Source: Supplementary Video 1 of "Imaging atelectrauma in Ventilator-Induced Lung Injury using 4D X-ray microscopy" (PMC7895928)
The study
The authors injure the lungs of anaesthetised, muscle-relaxed, mechanically ventilated New Zealand White rabbits by saline lavage (surfactant depletion) followed by injurious ventilation. They then image the chest in vivo with synchrotron phase-contrast CT (52 keV, voxel about 22.6 µm) to study the behaviour of airspaces within a breath.

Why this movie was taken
It is the example dynamic reconstruction, one 2D slice from Rabbit-1 after injury, held upright and back on protective ventilation (PEEP 5 cmH2O; airway pressure about 5 to 25 cmH2O). There is no stain or label: grey level reflects X-ray attenuation, so air is dark, soft tissue, blood and non-aerated lung are grey, and bone is bright. Breaths were triggered by the ECG, and projections from about 1000 breaths were sorted by phase, so the movie is a composite respiratory cycle, not one real breath. Phases are roughly 150 ms apart, 10 to 15 per cycle; the file repeats frames and may loop. No clock is printed. Scale bar 5 mm.

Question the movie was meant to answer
Does lung aeration change within a ventilated breath in the injured lung, and if so, where and when?

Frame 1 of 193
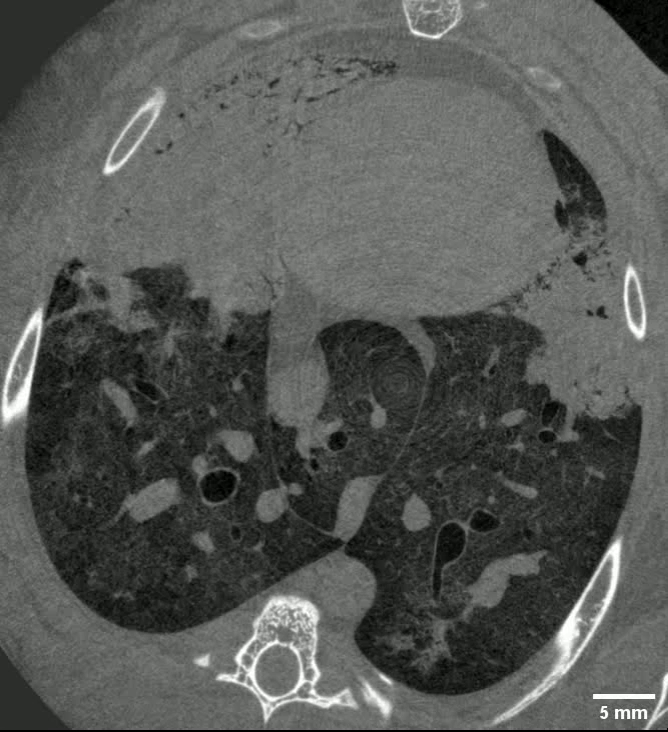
This is a rabbit thorax in cross-section, sternum ventral and spine dorsal, with the heart between the two lungs. Air reaches the alveoli through bronchi, seen here as dark lumens with thin walls, several running beside blood-filled vessels. Normally, surfactant lowers surface tension so that small airspaces stay open at end-expiration. Lavage has depleted it, so airspaces need more pressure to open and close more readily as pressure falls. The experiment asks whether the ventilator's swing between about 5 and 25 cmH2O reopens and recloses them within each breath, the repeated stress behind atelectrauma.

The injury is already patchy. The dorsal lung is still aerated, including the part between the vena cava and the thin mediastinal fold, while much of the ventral lung beside the heart has lost its gas and attenuates like blood and muscle, so its border with the heart is hard to trace. Small gas pockets persist within it, probably airways or trapped airspaces, and one aerated wedge survives along the left ventral heart border. The ragged aeration boundary and a hazy dorsal patch in the left lung suggest that neighbouring units differ in stability. One phase cannot separate collapse from flooding, or show which units will reopen.

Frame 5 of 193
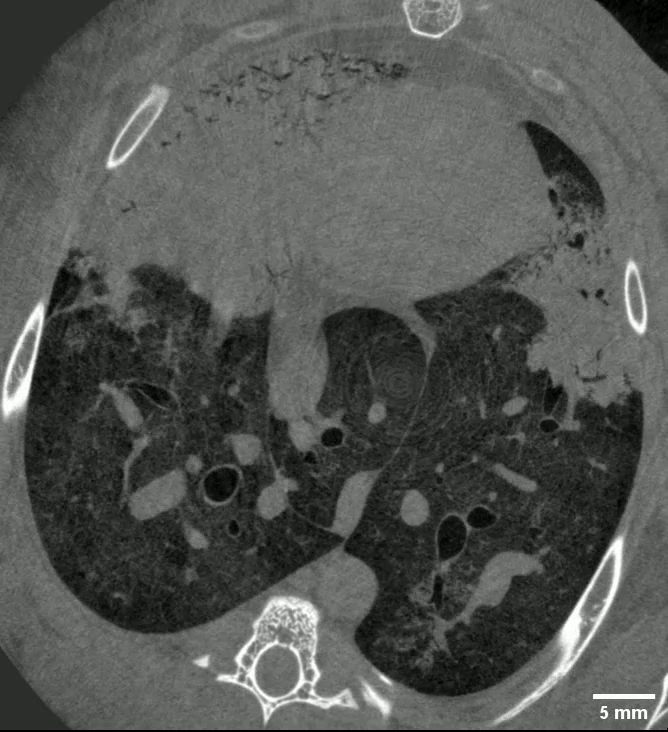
The lung is beginning to inflate while the heart shrinks back from it. The ribs shift ventrally by about half a millimetre; over the same step the heart's dorsal and left borders withdraw by about a millimetre, probably through contraction. Gas increases mainly at the edges of the injured region. Along the left heart border, scattered specks become a more continuous aerated strip, and the ventral wedge broadens into the vacated space. Hazy lung at the right aeration boundary also looks darker. Rising pressure may be opening marginal units that surfactant loss left unstable, but lung released from the heart's pressure would look much the same.

Within the airless lung, gas now forms thin branching lines, both ventrally and near the left boundary, supporting the earlier suggestion that many of the pockets are airways. The tissue between them stays dense, so these airways hold gas while the alveoli beyond remain collapsed or flooded.

Vessels and bronchi have also changed outline as lung slid through the slice, so some apparent gas gain may be different tissue entering the plane. Recruitment is plausible here, but not separable from the heartbeat.

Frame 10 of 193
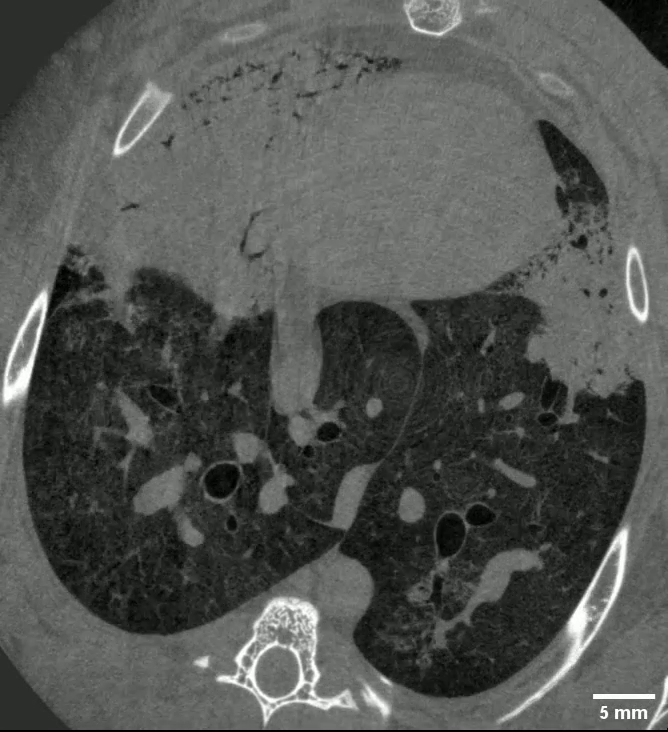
The lung is still inflating, and most of this step's gas seems to go into lung that was already open. The ribs rise further ventrally and both dorsal lungs darken, so vessels stand out more sharply: each volume of tissue now holds more gas. The haze at the right aeration boundary and in the left dorsal patch thins, which fits unstable units expanding or opening, although the dorsal patch does not clear.

The dense left lateral lung stays airless and its edge simply moves ventrally with the lung, so the pressure reached so far has not recruited it. A longer, curved gas-filled branch appears in the airless tissue near the right heart border, probably an airway that opened or slid into the slice.

The heart enlarges again, probably by filling, and its left border shifts toward the ventral wedge. The wedge narrows, the heart-border strip thins and the gas lines behind the sternum become sparser although the lung is inflating, so these margins respond to the heartbeat as well as to pressure. The vena cava narrows from about 4.6 to 3.9 mm, possibly because rising thoracic pressure compresses it, but slice motion could also do this.

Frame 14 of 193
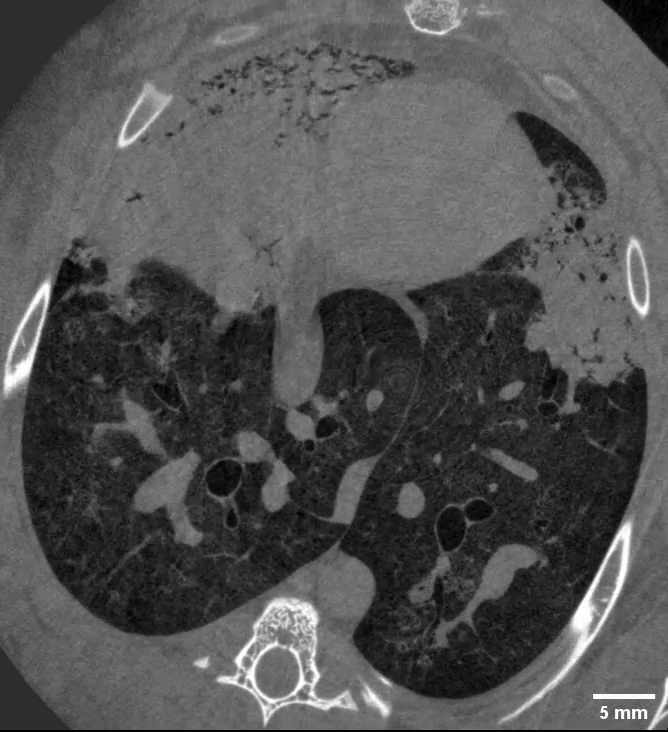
Inflation continues while the heart contracts again, so only part of the gain at the margins can be credited to pressure. The ribs rise a further half to nearly one millimetre, and the heart's dorsal border retreats by one to two. Along the heart, the speckled strip becomes a solidly aerated triangle; a thin line, probably an interlobar fissure, separates it from the dorsal lung, so this looks like a neighbouring lobe's edge filling. Behind the sternum, scattered gas lines become a dense branching network. Both regions also gained gas at the previous contraction, but the triangle now holds about a third more than it did then, and the retrosternal lines are darker and better filled.

A clearer sign of pressure lies just dorsal to the large left airway, where gas specks spread through tissue that was almost airless at that earlier contraction. Deeper, the left lateral lung stays dense. Its short gas branches resemble those seen when the heart last contracted, so they have probably moved back into the slice.

Near the right heart border, the long curved airway gives way to finer branches, again favouring slice motion and cautioning against reading every gas change as recruitment.

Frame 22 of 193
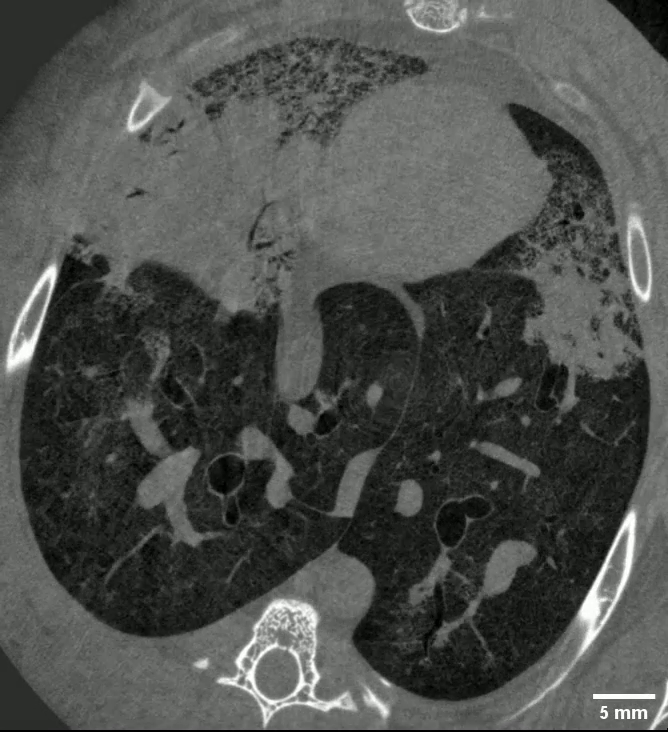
Recruitment now spreads through lung that had been mostly airless, giving the strongest evidence so far that rising pressure reopens airspaces within the breath. On the left, gas first links the ventral wedge to the triangle along the heart border, then extends toward the ribs. Between the large airway and a pair of deeper lumens, the gas share of the tissue rises about fourfold. The airways and fissure remain recognisable, and the heart is contracted at both ends of the interval, so neither slice motion nor the heartbeat alone is a likely explanation. Behind the sternum, gas increases even while the heart briefly enlarges, then branching lines give way to a fine, nearly continuous mottle with well over twice the initial gas. Gas has probably passed beyond the airways into many airspaces. Recently opened units probably pull on closed neighbours, helping them open while concentrating stress at their shared walls.

A third patch fills beside the vena cava, where dense right lung becomes mottled and stays so through the heart's excursion. The long curved airway next to it has returned, which may still be slice motion.

Opening remains uneven: the left lateral core and most of the right ventral lung between these patches stay dense, probably because they need more pressure or time, or are flooded.

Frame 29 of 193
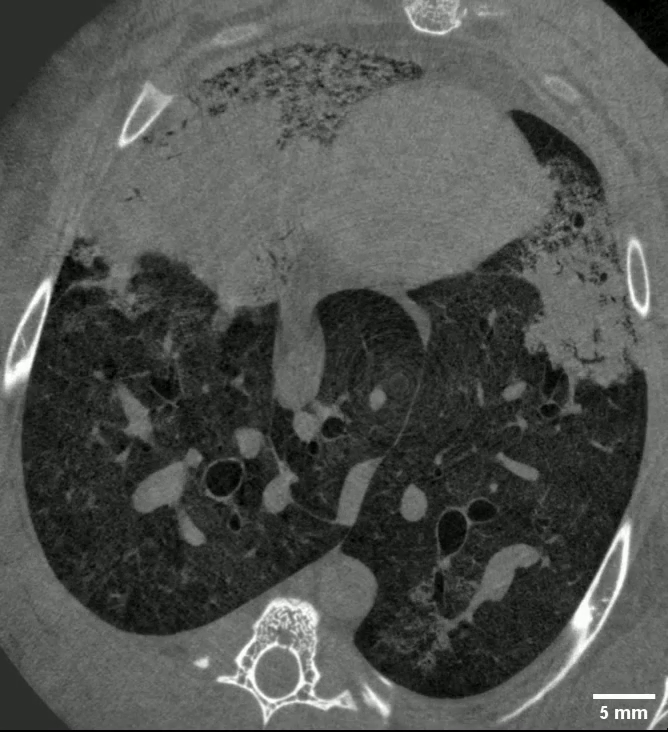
The lung has turned from inflation to deflation, and marginal units lose gas from the first step after peak volume, with no sustained hold. The ribs drop only slightly at first and then faster, and the dorsal lungs turn greyer, with more tissue per volume of lung as open airspaces shrink. On the left, tissue between the ventral wedge and the dense lateral core loses about half its gas around airways that stay open and recognisable. It begins to empty when the ribs have barely moved, and the heart is contracted at both ends of the interval. This favours local closure over slice motion or the heartbeat alone and strengthens the evidence for opening and reclosing within the breath. The wedge's ventral tip stays aerated, so stability differs over a few millimetres.

Behind the sternum, the fine mottle coarsens as grey tissue spreads between the gas pockets, probably as small airspaces empty or close while some airways stay open. Fluid shifting into them could look similar. The recruited patch beside the vena cava also fades, losing about half its gas, while the curved airway next to it shrinks to specks, possibly by leaving the slice. Haze returns at the right aeration boundary and in the left dorsal patch, but vessels there change outline too, so slice motion contributes.

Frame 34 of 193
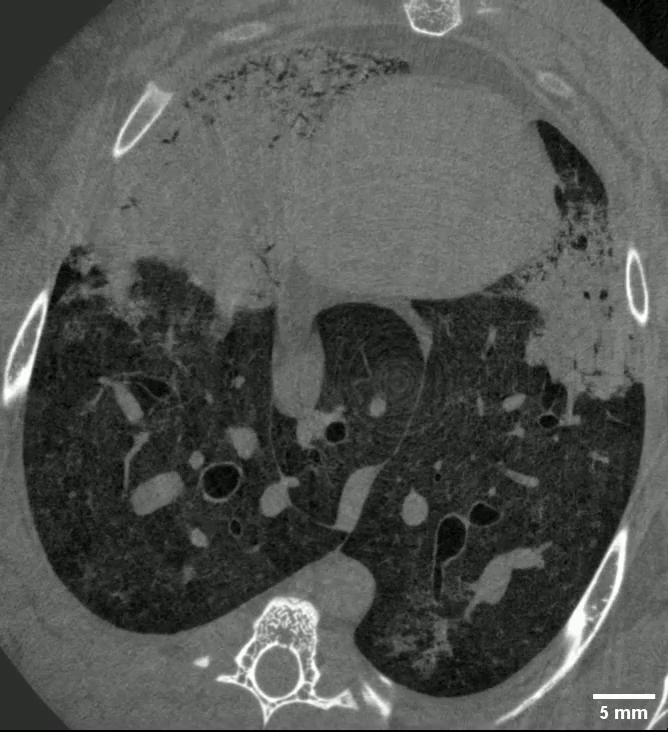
Deflation continues, and the injured margins lose much of their remaining gas while the larger airways supplying them stay open. Dense tissue fills most of the space between the heart-border triangle and the ribs: around the paired airway lumens, the gas share falls from about a fifth to a few per cent, while the lumens remain clearly gas-filled. The surrounding airspaces have probably emptied, closed or taken in fluid: without surfactant, surface tension favours closure of small units, whereas larger airways have wider lumens and stiffer walls.

The heart enlarges in the same step. The triangle pressed against it breaks up into a narrow, speckled strip, and a curved branch near the core's dorsal edge fades; earlier fillings did the same, so these are weaker evidence for closure. The left ventral wedge stays solidly aerated over a longer stretch, probably as displaced lung slides through the slice.

Behind the sternum, the mottle thins into separate pockets and branching lines, approaching its pattern before recruitment. Its loss here is proportionally larger than when the heart enlarged early in inflation, which supports reclosing within the breath. The vena cava widens toward its earlier size, as expected if falling thoracic pressure compresses it less.

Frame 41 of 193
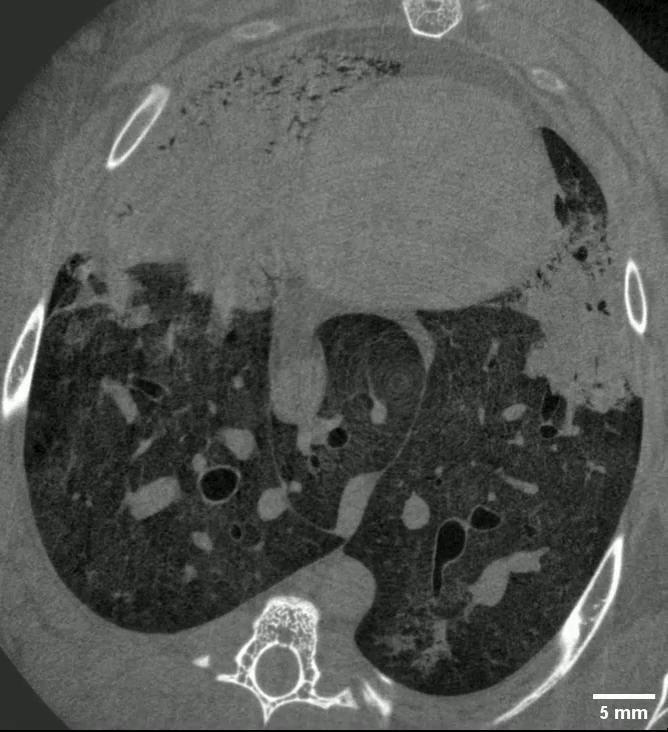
The lung is still deflating, but the heartbeat is now clearly moving lung within the slice and changing its apparent aeration. The ribs keep dropping dorsally, yet midway the aerated triangle beside the heart broadens as the heart's dorsal border retreats ventrally, then shrinks to a speckled strip as that border returns. A curved airway in the left lateral core also reappears and fades. Recruitment is unlikely to explain this brief gain at falling pressure; cardiac displacement and slice motion fit better. Because breaths are ECG-triggered, sorting preserves this motion. Yet pressure matters too: at this contraction the triangle holds about a third less gas than at the previous one, early in deflation.

At the right aeration boundary, hazy lung becomes patchier and denser, consistent with unstable units emptying or closing, although a fissure-like line entering the plane shows that tissue has shifted too. Behind the sternum, gas thins further to separate specks and short lines. In the left core, round airway lumens stay open, so that tissue remains airless despite air-filled airways.

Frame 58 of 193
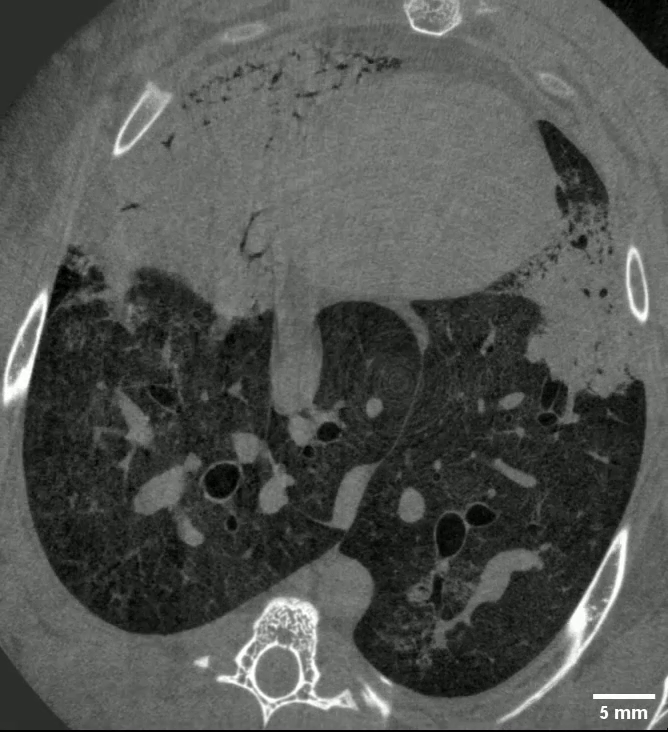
The lung reaches end-expiration and begins inflating again. The ribs settle to their most dorsal position, then rise ventrally; the dorsal lungs, greyest and most mottled near the turn, darken as open airspaces take in gas. At this low point the dorsal lung stays well aerated, so PEEP and the remaining surfactant probably hold those units open, while the left lateral core stays airless around gas-filled airways. The vena cava is widest around this turn and narrows again as the lung fills, as expected if thoracic pressure compresses it.

Early inflation mainly expands open lung and airways. The right aeration boundary moves ventrally and loses some haze, and gas lines behind the sternum do not become the fine mottle seen near peak volume. This fits some units needing higher pressure to open. The curved airway by the right heart border reappears as right-lung vessels change outline, so slice motion contributes.

The heartbeat persists: around end-expiration the heart-border triangle and a curved airway in the left core come and go together while rib movement is small. The retrosternal lines change only slightly with the heart while pressure falls, but fill markedly when contraction coincides with early inflation, then thin as the heart enlarges. There, pressure and heartbeat act together.

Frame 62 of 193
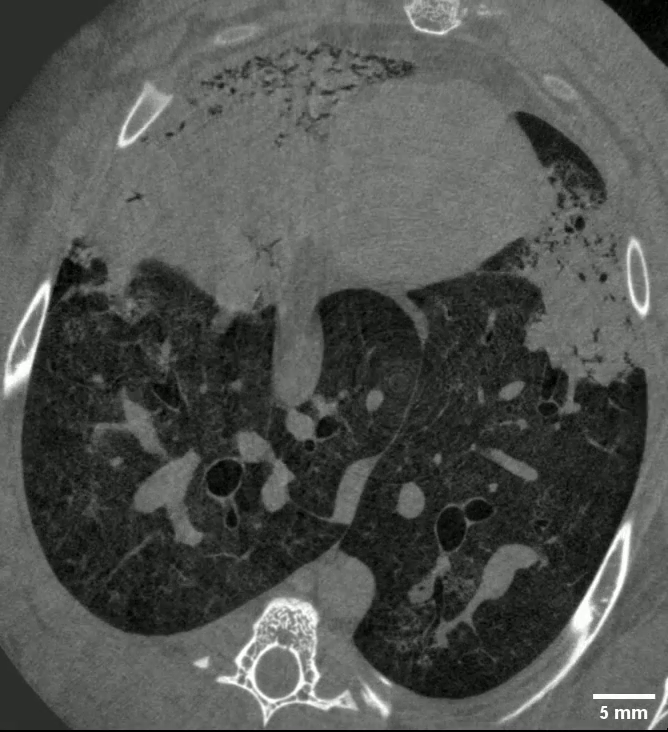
Pressure is probably still rising, and gas is spreading through small airways in the injured lung, but the heart contributes to this step. The ribs rise by half to nearly one millimetre while the heart's dorsal and left borders retreat. At the same time, the triangle beside it turns from a speckled strip into solidly aerated lung bounded by the fissure, and the ventral wedge extends into the vacated space. The triangle made a similar gain when the heart contracted early in this inflation, so cardiac displacement probably explains much of this one; it now ends about a third fuller, which fits added pressure.

Behind the sternum, sparse gas lines thicken into a dense branching network. That earlier contraction filled many of the same lines, so the heart contributes here too, but they are now darker and better filled, consistent with pressure opening or widening some airways. Dorsal to the large left airway, gas specks also spread beyond their extent at that contraction. In the left core, new branches appear but the tissue between them stays dense, so most airspaces there are not recruited.

The curved right airway again gives way to finer branches. The whole pattern closely repeats the previous inflation, probably because the composite cycle is looping, so it is not independent confirmation.

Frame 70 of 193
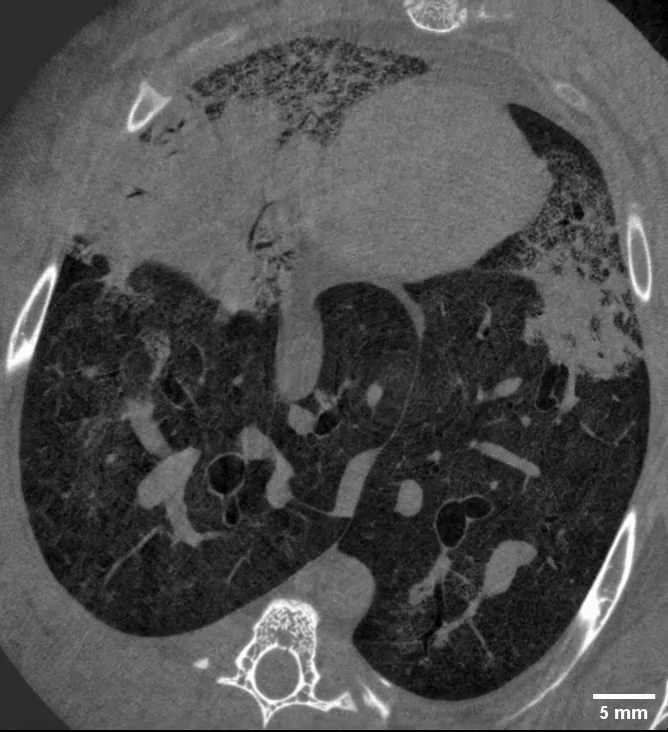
Rising pressure is now aerating lung that was airless, and here recruitment can be partly separated from the heartbeat. The heart's left and dorsal borders first bulge outward, thinning the triangle, yet gas increasingly links it to the ventral wedge. As the borders withdraw and the ribs rise further, fine mottle spreads from this bridge toward the ribs. A large airway and a pair of smaller lumens remain recognisable while the dense tissue around them turns mottled, so gas has probably passed beyond conducting airways into many airspaces.

Behind the sternum, gas rises by about a third even as the heart enlarges, then roughly doubles when it contracts. Early in inflation, cardiac enlargement thinned the same network, so this gain runs against the heartbeat's usual effect and points to pressure-driven opening. Beside the vena cava, dense right lung also becomes mottled and stays so through the heart's excursion.

The left core shrinks but stays largely dense, with gas mainly at its rib-side margin; most right ventral lung between the recruited patches also resists. These match the first inflation, as expected from a looping cycle.

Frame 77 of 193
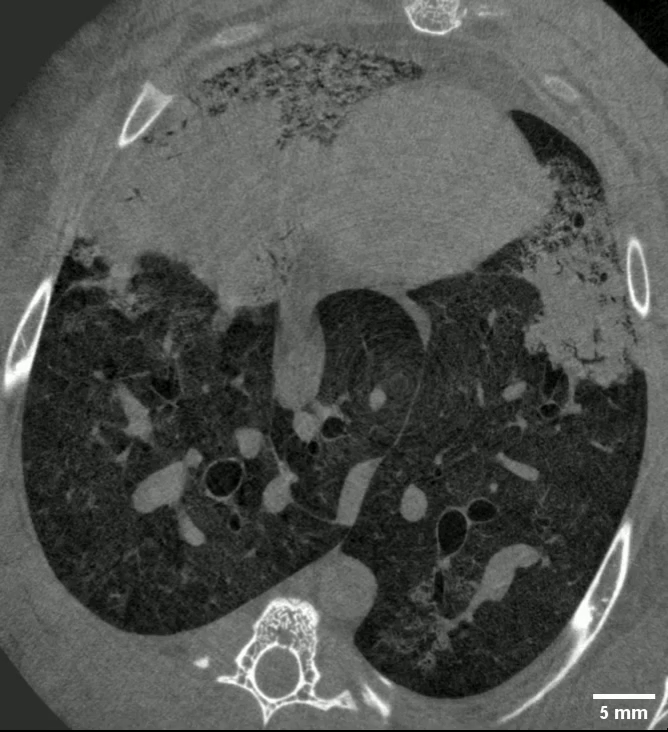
The lung has turned from inflation to deflation, and the least stable margins lose gas from the first step, when the ribs have barely begun to sink. Most recruited lung is still mottled then, but thinner; both dorsal lungs grey later in the interval, as open airspaces give up volume. On the left, dense tissue spreads from the core toward the ventral wedge, and the gas share between the large airway and the paired lumens falls by about half while those airways stay open. The heart's left border bulges briefly but ends near where it began, so the heartbeat alone does not easily explain this loss; closure or fluid entering small airspaces is more likely.

Behind the sternum, the fine mottle coarsens as grey tissue separates the gas pockets, and the patch beside the vena cava fades. Haze thickens at the right aeration boundary and in the left dorsal patch, but right-lung vessels break into different cross-sections, so slice motion contributes there. A branched airway appearing in the left core is probably also motion. The sequence closely repeats the first deflation, as expected from looping.

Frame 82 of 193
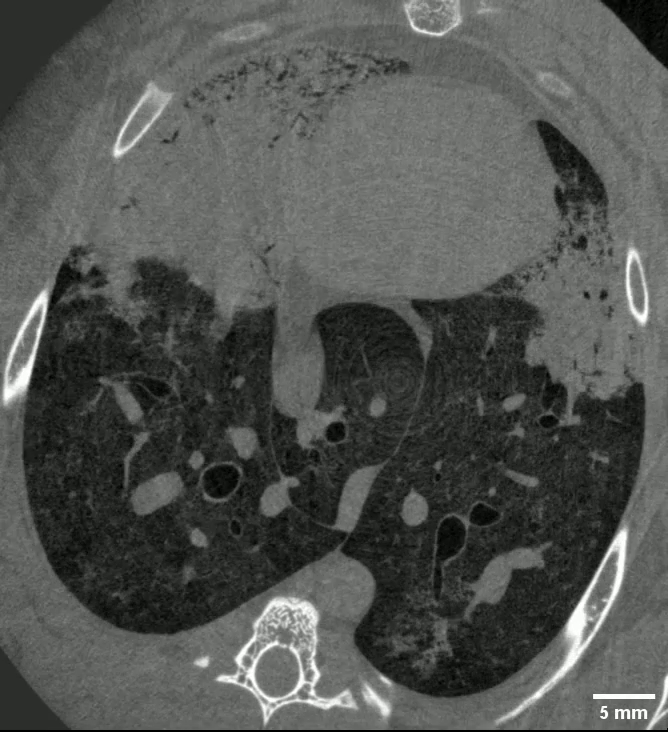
Falling pressure is letting unstable lung empty while the heart enlarges, and the two effects now act together. As the ribs sink, the heart's left and dorsal borders expand, probably with filling, and the triangle beside it thins to a speckled strip. Earlier heartbeats did the same to that triangle, so its loss is weak evidence for closure.

Closure is better supported nearer the ribs. Dense tissue replaces the fine mottle around the paired airways while their lumens and the larger airway stay open, so gas has left the small airspaces around them, or fluid has entered. Behind the sternum, the mottle breaks into separate pockets and short lines, losing about two fifths of its gas; the heart's enlargement early in inflation removed only about a fifth, although its pressure may contribute.

The ventral wedge becomes narrower but longer, which at falling pressure suggests displacement by the heart or slice motion. Right-lung vessels and airways also change cross-section, so haze there remains ambiguous.

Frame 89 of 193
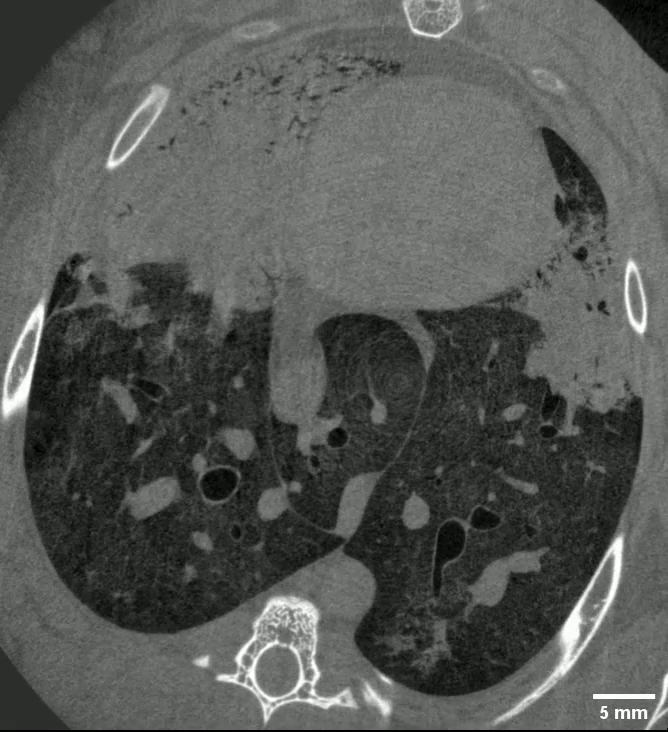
The lung keeps deflating, and the heartbeat again reshapes its margins; comparing similar heart positions helps separate the two effects. The ribs sink throughout. Midway the heart's left and dorsal borders withdraw, the triangle broadens and a curved airway appears in the left core; when the heart enlarges again, the triangle returns to a speckled strip and the airway fades. A gain that reverses while pressure falls is better explained by cardiac displacement than by recruitment.

With the heart enlarged at both ends of the interval, less gas remains at the end. The strip is thinner, the mottle between the ventral wedge and the ribs has become denser, and gas behind the sternum is sparser. Falling pressure has therefore probably let small airspaces empty, close or take in fluid, although the heart also sits slightly more dorsally. The paired airway lumens stay open. At the right aeration boundary, denser patches appear beside a fissure-like line, so tissue movement contributes there, as in the previous deflation.

